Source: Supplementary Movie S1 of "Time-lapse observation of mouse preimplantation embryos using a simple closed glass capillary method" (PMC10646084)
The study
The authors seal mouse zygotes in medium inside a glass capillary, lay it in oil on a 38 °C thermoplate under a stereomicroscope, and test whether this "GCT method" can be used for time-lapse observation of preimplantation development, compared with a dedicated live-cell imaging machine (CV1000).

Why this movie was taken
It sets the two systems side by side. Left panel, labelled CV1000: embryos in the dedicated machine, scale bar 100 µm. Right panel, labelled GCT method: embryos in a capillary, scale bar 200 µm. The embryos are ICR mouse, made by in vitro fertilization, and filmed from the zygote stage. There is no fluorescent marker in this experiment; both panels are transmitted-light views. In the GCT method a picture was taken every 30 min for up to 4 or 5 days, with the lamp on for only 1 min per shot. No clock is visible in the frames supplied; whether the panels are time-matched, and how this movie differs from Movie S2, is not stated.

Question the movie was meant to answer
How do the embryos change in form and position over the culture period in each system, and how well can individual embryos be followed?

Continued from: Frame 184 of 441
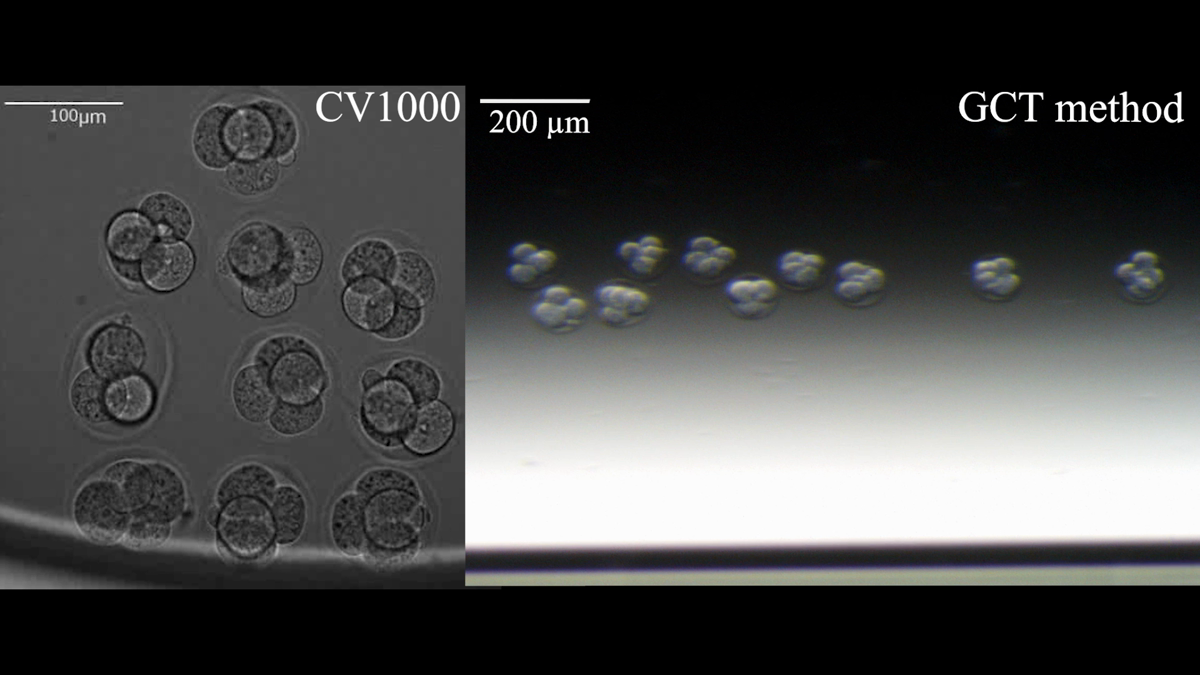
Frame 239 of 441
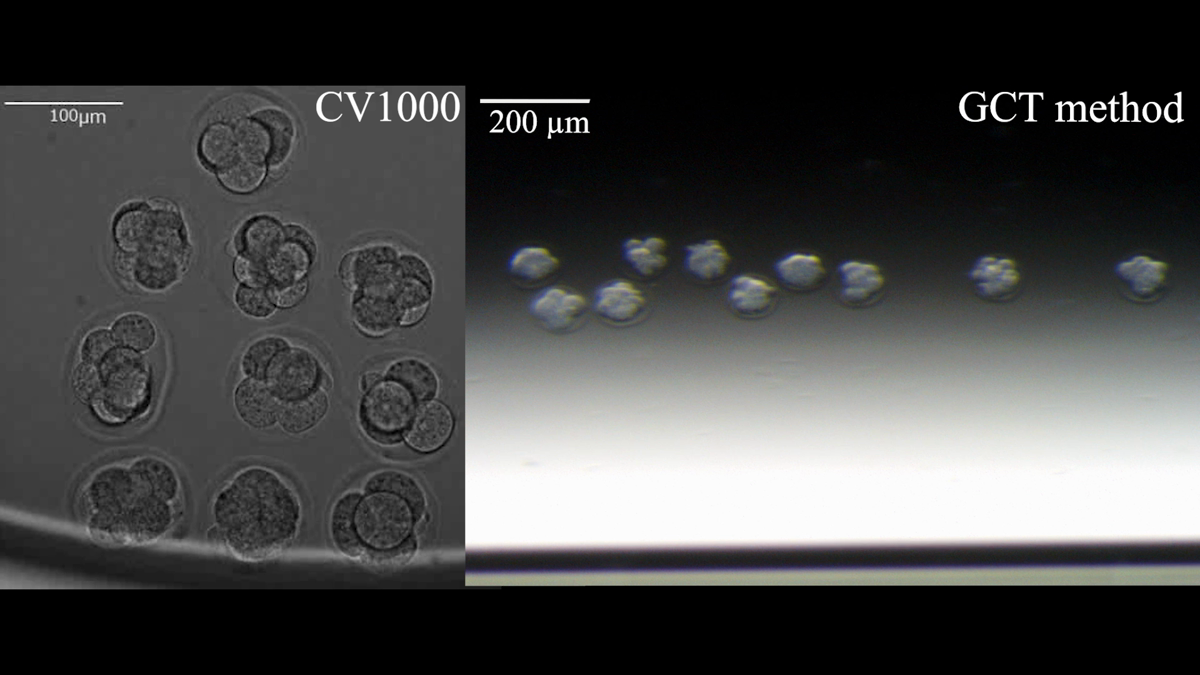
The embryos are passing through third cleavage, and the earliest are now compacting. In the CV1000, seven of ten add smaller blastomeres, roughly 35–40 µm across, as expected when volume halves again without growth; three still look four-celled. Cells within an embryo divide in turn, so large and small blastomeres briefly coexist. Overlap prevents exact counts.

One CV1000 embryo near the well edge first becomes a cluster of rounded cells, then its clefts close and its outline smooths; two other early dividers show similar but less complete flattening. Several capillary embryos likewise go from lobed to smoother masses, one well before the others, while the rest stay lobed. In mouse embryos generally, E-cadherin adhesion and actomyosin tension at cell–medium surfaces draw blastomeres together, while apical–basal polarity prepares the outer cells to become trophectoderm. Here only the shape change is visible.

The capillary embryos remain individually traceable, but compaction hides their cell boundaries.

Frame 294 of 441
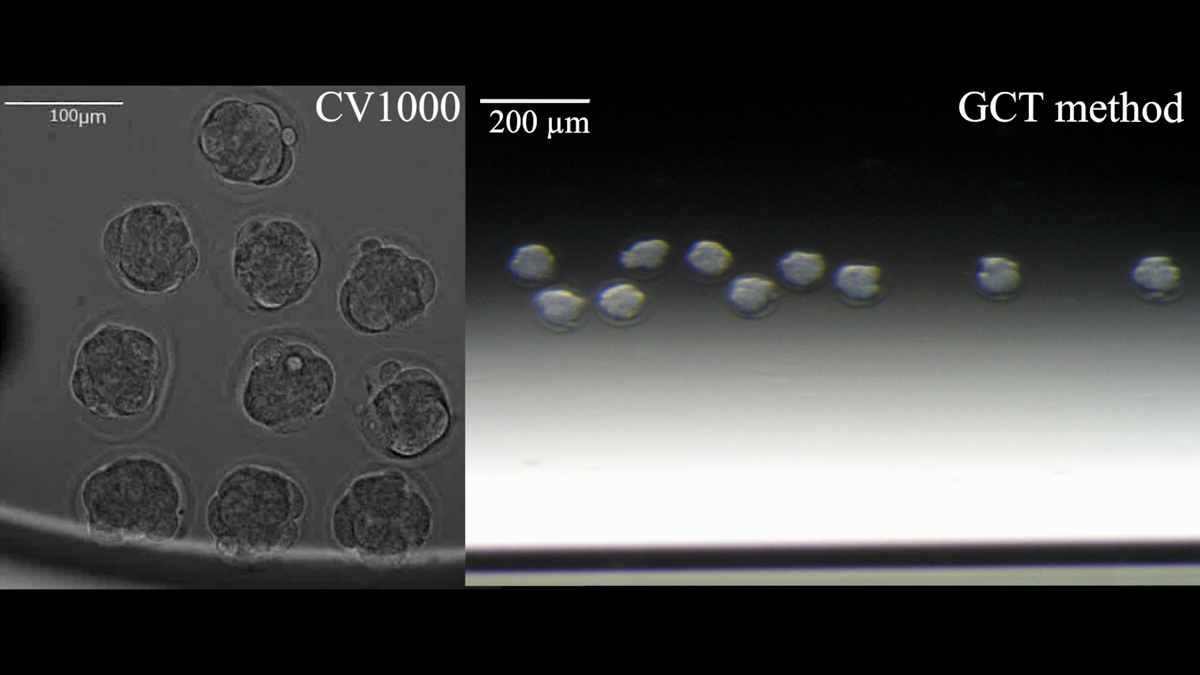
The embryos finish third cleavage and become compacted morulae, and some are probably already in fourth cleavage. In the CV1000, the last four-celled embryos divide, then their deep clefts close; the slowest stays lobed longest. All ten now form tight masses in which most cell boundaries are hard to see.

Compaction is not a smooth one-way change. The early compactor near the well edge pushes out a rounded cell again, and another embryo closes up, briefly reopens into distinct round blastomeres, then flattens again. In mouse embryos generally, mitotic cells round up and weaken their contacts, so the fourth cleavage probably explains these reversals, though I cannot count daughters. Oriented divisions and cell internalization in this period can create inner cells, which are not resolved here.

Small bodies beside or over several morulae are probably polar bodies, but fragments or excluded cells are possible. The capillary embryos also become rounder overall, some still bumpy, and stay traceable despite small shifts. Neither system shows a clear blastocoel.

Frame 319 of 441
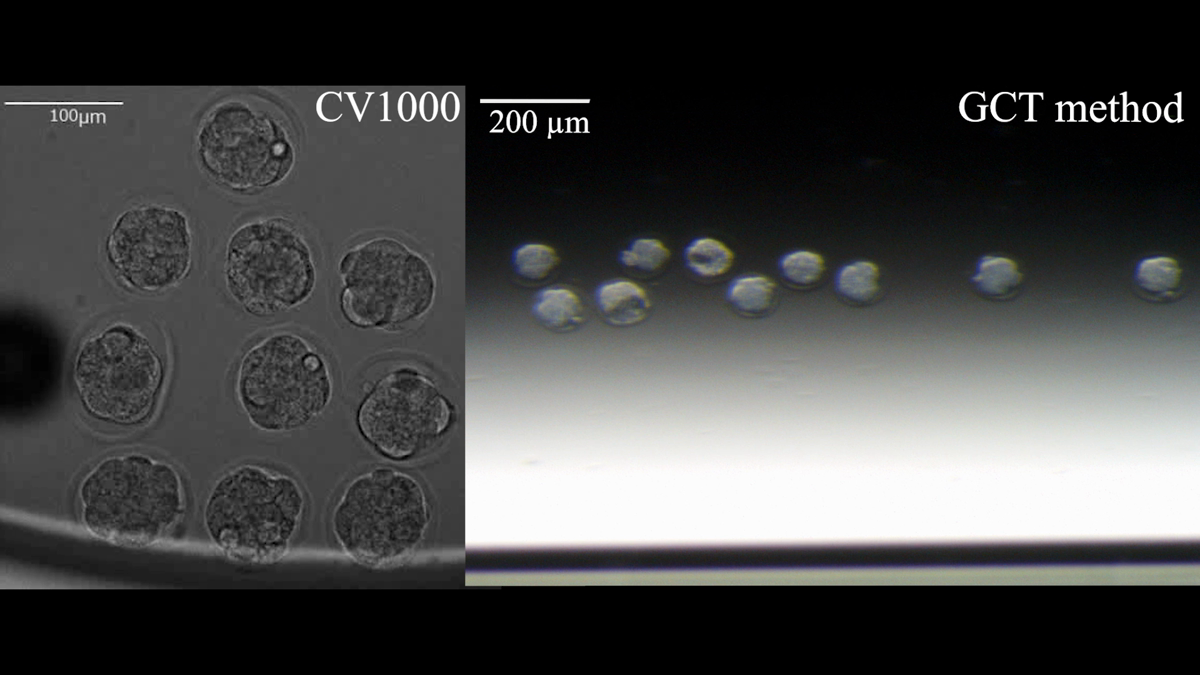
The most advanced embryos are probably starting to cavitate, while the others remain morulae whose surface cells keep rearranging. In the capillary, two neighbouring embryos change from solid masses to a bright rim around a darker interior, one starting slightly before the other, and the change strengthens and persists. This fits an early blastocoel, although its boundary is not resolved. In mouse embryos generally, Na⁺/K⁺-ATPase in the outer epithelium drives ions and water inward, while tight junctions limit leakage. The more advanced embryo has begun to widen, by about a tenth.

The CV1000 morulae alternate between smooth and scalloped outlines, probably as cells round for mitosis and then flatten again. The early compactor near the well edge gains two small pale, rounded pockets on its edge-facing side. They are probably the first fluid pockets there, though vacuoles or rounded cells are possible. Two embryos on the side facing the capillary panel draw protruding cells or bodies against the mass, and pale crescents appear at their edges. These could be flattened outer cells, excluded cells or small fluid spaces, so no CV1000 embryo has a certain blastocoel. The capillary embryos remain traceable, with onset of cavitation differing between neighbours.

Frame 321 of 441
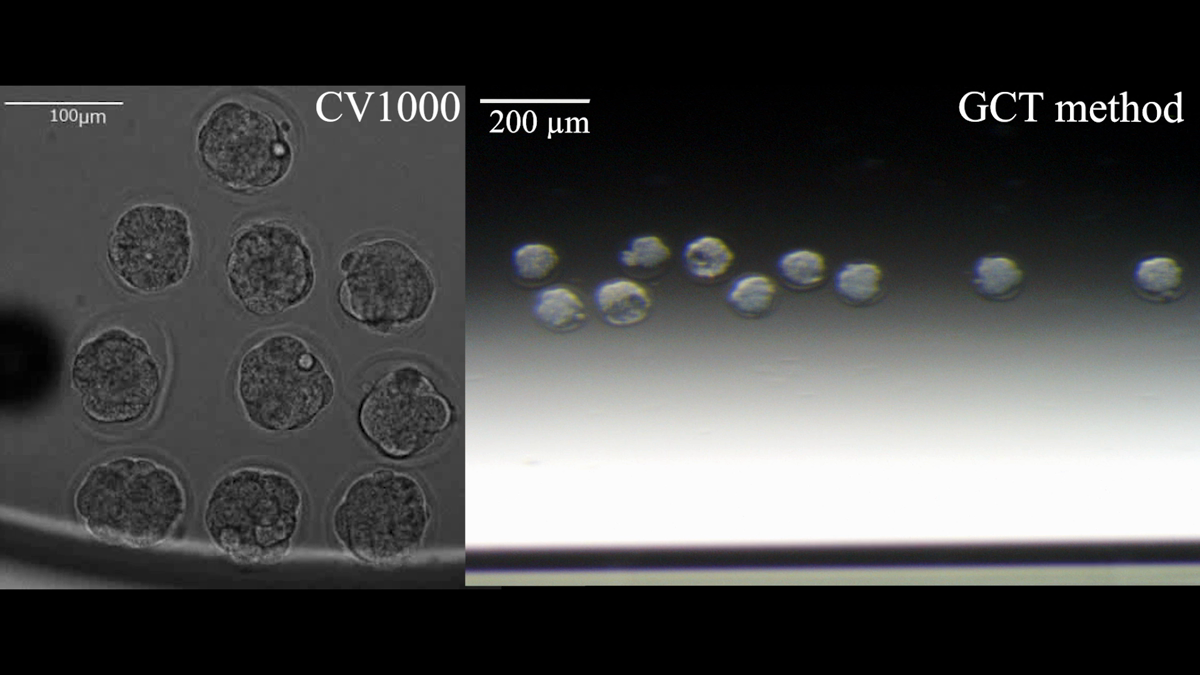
In the capillary, the more advanced of the two probable early blastocysts is becoming polarized. Its darker interior now extends further across one side, bounded there by a thin bright rim, while a thick cap of cells remains opposite. This strengthens the case for a blastocoel pushing cells aside; in mouse embryos generally, such a cap includes the inner cell mass. The embryo is barely wider than one picture earlier, so fluid has probably pooled among the cells more than it has stretched the outer epithelium. Its neighbour's dark pit looks smaller and more broken up, perhaps because cells overlie it or a small cavity partly collapsed, so its cavitation remains less certain.

The CV1000 morulae are still reshaping: two become more scalloped, while another loses most of a pale crescent as its outline closes. That reversibility favours shifting cells or transient fluid spaces over a settled blastocoel there. By contrast, the early compactor near the well edge keeps both pale pockets and one is larger, which makes fluid accumulation there more likely. Another capillary embryo keeps a lobe apart from its main mass, possibly an excluded blastomere or fragment.

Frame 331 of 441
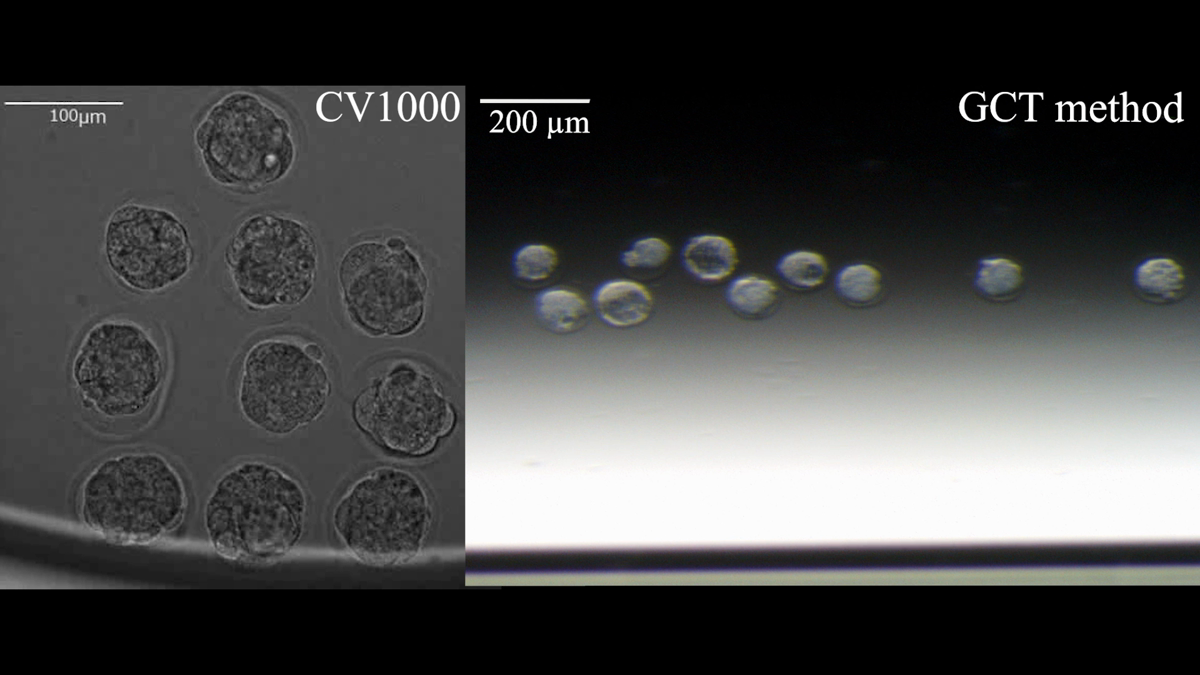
Fluid is now accumulating clearly in the most advanced embryos of both systems. In the capillary, the neighbour whose cavity I doubted gains a broad, continuous dark interior within a thin bright rim and widens slightly, so its earlier broken-up pit was probably a small cavity partly hidden by cells, or one that briefly shrank. The other early blastocyst keeps its cavity and looks rounder. A third embryo, farther along the tube, develops a dark interior on one side, suggesting that it too is cavitating.

In the CV1000, one of the two pockets in the early compactor near the well edge swells step by step into a broad pale space, while the other stays small. Its steady growth fits a young blastocoel. In mouse embryos, microlumens at cell contacts exchange fluid and coarsen into a single cavity [PMC8445475]; unequal growth of two pockets fits that, though flow between them is not visible.

The other CV1000 embryos remain mainly morulae. One smooths out, becomes scalloped again, then rounds up, consistent with continuing divisions and contact remodelling. Two carry small rounded bodies at their edges, probably polar bodies or excluded cells. Pale crescents beside two masses facing the capillary panel persist or widen, so early cavities are possible there, but neither is certain.

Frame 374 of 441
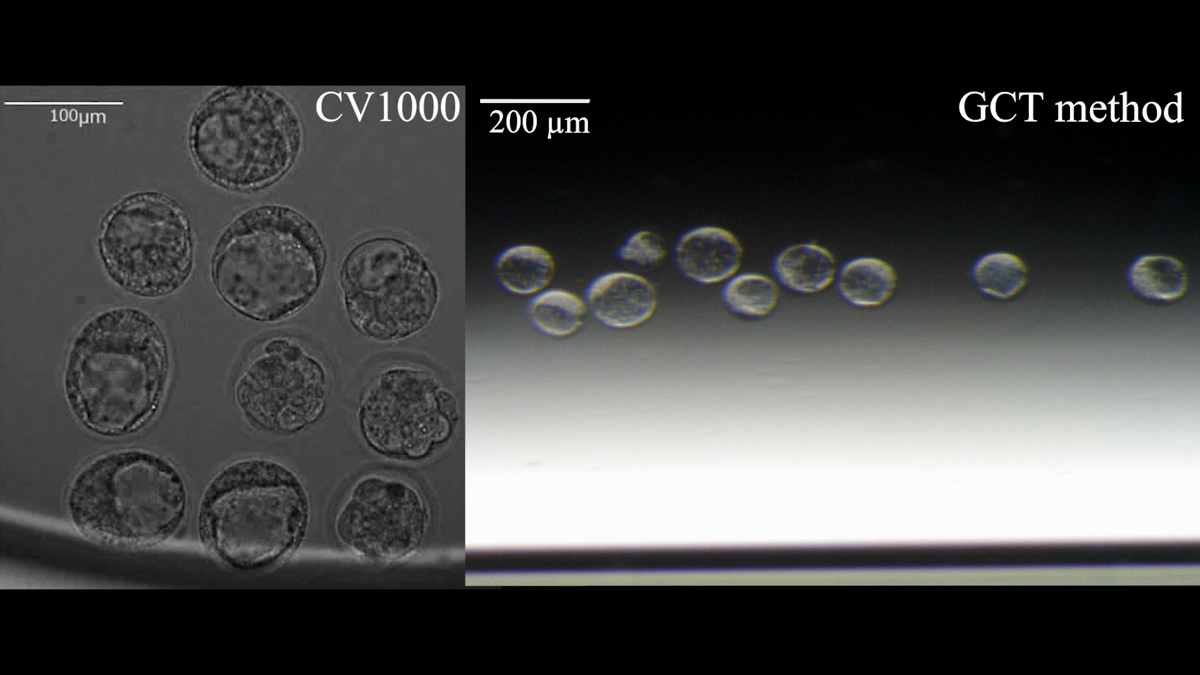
Cavitation is now spreading through both systems. In the CV1000, seven of ten embryos hold clear fluid spaces. The leader beside the well edge fills most of its width first. Its neighbour opens two pockets on opposite sides; one then shrinks away as the other grows, and the two never visibly touch. That fits fluid passing from the smaller lumen to the larger between cells, the coarsening described in mouse embryos [PMC8445475], more than direct fusion. Fluid pushes the remaining cells into a cap, probably containing the inner cell mass, and one embryo widens from about 77 to 97 µm. Another expands, then shrinks, probably because its epithelium leaked or contracted, as blastocysts commonly do.

In the capillary, most embryos acquire darker interiors and thin rims, and the two leaders swell to roughly 120–130 µm along the tube as fluid probably stretches the trophectoderm and thins the zona. The embryo with the separate lobe briefly shows a rim around a darker centre, then shrinks irregularly.

Three CV1000 embryos remain cavity-free with loose or irregular cells, so they are delayed or failing. The earlier crescents facing the capillary panel were probably not stable blastocoels: one embryo closed up before cavitating late, the other still lacks a clear cavity.

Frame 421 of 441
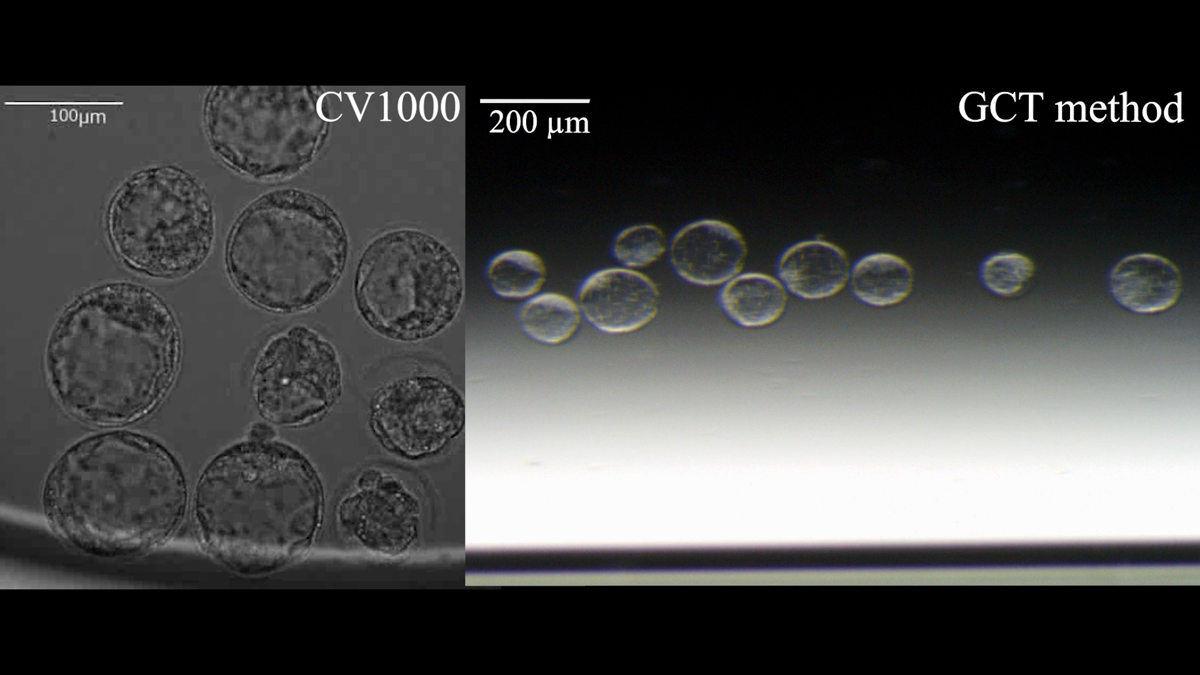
The blastocysts are expanding in pulses, filling with fluid, abruptly collapsing and then refilling. In the CV1000, the widest reaches roughly 120 µm; its cells thin to a narrow rim and its zona is stretched. Its upper neighbours shrink at different times, and their cavities then enlarge again; the late cavitator facing the capillary panel loses its cavity altogether, stays a granular ball for a while, then refills. Capillary embryos do the same: one at the near end collapses and refills, another shrinks more than once, and the far-end embryo swells steadily. In mouse blastocysts generally, pressure or mitosis can briefly breach trophectoderm junctions, and ion pumping refills the cavity once they reseal.

On one expanded CV1000 embryo, a small rounded knob appears beyond the outline, then persists. It is probably trophectoderm herniating through the zona as hatching begins, though an expelled cell or fragment is possible.

The capillary embryo with the lobe rounds up and swells, so its earlier shrinkage was reversible, not proof of failure. The three lagging CV1000 embryos remain small but begin to collect fluid. The one near the well edge opens a clear cavity across half its width, then collapses abruptly into a ragged cluster with separate cells at its edge; the other two show pale spaces, one of them still present.

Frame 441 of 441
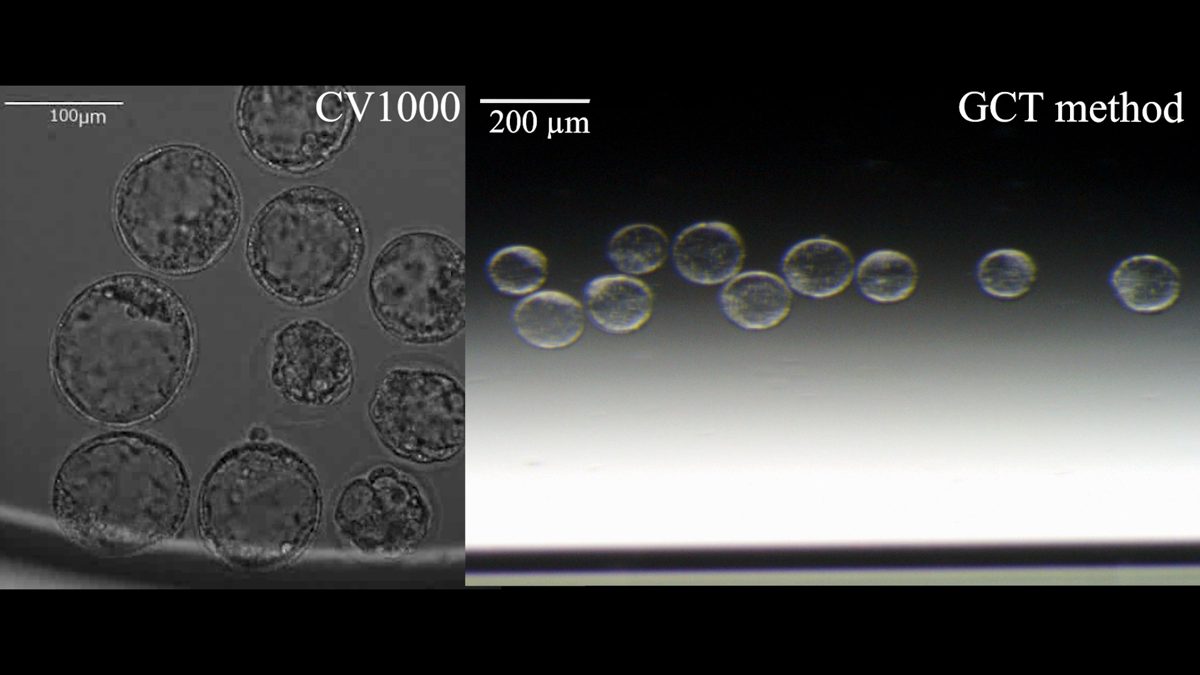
The movie ends with blastocysts still cycling through collapse and refilling, and none has fully hatched. In the capillary, a large embryo near the near end collapses between two successive 30-min pictures, from nearly 150 to about 100 µm along the tube, inside its stretched zona, which stays behind as a faint surrounding ring. It then refills over several pictures to about 120 µm, nearly meeting the slackened ring but well short of its earlier size. Fast loss and slow recovery fit a brief epithelial leak or contraction, followed by ion-driven refilling. One neighbour shrinks later, so the pulses are not synchronous, while the isolated embryo swells.

In the CV1000, one blastocyst widens from about 88 to 107 µm, and one beside the well edge shrinks, then recovers. The knob persists but looks smaller, which weakens my reading of it as hatching. All three laggards cavitate. Two enlarge with pale spaces that remain at the end. The third expands its pale space until a thin rim surrounds a broad cavity, then collapses in the last picture to a granular mass inside its zona. That mass is therefore probably a collapsed late blastocyst, not an embryo that never cavitated.

All ten capillary embryos end blastocyst-like and individually traceable, although this does not measure viability.

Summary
Fertilized mouse eggs divide their stored cytoplasm without growing, then build a sealed epithelium that pumps fluid inward. Times are frame numbers. Each capillary picture is held for about 2.5 frames, so at one picture per 30 min a frame is roughly 12 min and the movie about 88 h, if no picture was left out. All twenty embryos begin as single cells (frame 1). First cleavage was under way by frame 39 and complete in both systems by 87, followed by a long two-cell pause through 111. Second cleavage was well advanced by 166 and settled by 184. Third cleavage and the first compaction appeared by 239, and compacted morulae dominated by 294, with outlines reopening and closing, probably around mitosis. Probable cavities appeared in two capillary embryos by 319, a first CV1000 cavity grew from small pockets by 331, and seven CV1000 embryos held clear cavities by 374. In mouse embryos generally, ion transport and tight junctions drive this filling. Blastocysts then expanded, collapsed and refilled through 441. All ten capillary embryos ended blastocyst-like. Seven CV1000 embryos ended clearly expanded; the other three cavitated late, and one of these collapsed to a granular mass in the last picture. None fully hatched.

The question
The movie answers the question partly. Both systems show cleavage, compaction and cavitation (frames 1, 87, 184, 331, 441). The CV1000 resolves blastomeres, small bodies, early fluid pockets and cavity shape. The capillary shows stage and expansion, but neither pronuclei nor reliable cell numbers after compaction. Capillary embryos keep their order along the tube, with small shifts and some crowding as they swell, so all ten remain traceable at 441. CV1000 embryos also remain identifiable, but they spread apart, and several are cut off by the field edge at 441. The CV1000 interval and starting time are not stated, which prevents comparing developmental rates, and ten embryos per system cannot establish which supports development better.

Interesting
First, neighbouring blastocysts collapse and refill out of step (frames 374–441); one capillary embryo lost about a third of its width between two successive pictures and had only partly refilled over two hours later. I am confident of the volume changes, less so of the cause: local epithelial leakage, mitosis or contraction. Imaging faster with membrane and myosin reporters, plus a dye in the medium, could separate these.

Second, three CV1000 embryos reached the morula stage but lagged at cavitation, then filled late and, in two, collapsed again (by 421 and at 441). The delay and the collapses are clear; polarity defects, poor junctions, chromosome errors or culture stress are guesses. Staining for CDX2, ZO-1 and cell death, counting cells and sequencing single cells could test them.

Third, a capillary embryo with a separate lobe (frame 321) shrank irregularly, then formed a rounded blastocyst (441). It may have excluded abnormal cells or later reincorporated them; I have low confidence in either, because the lobe's identity and fate are unresolved. Confocal tracking with nuclear and membrane markers, then genotyping the lobe, would show which.

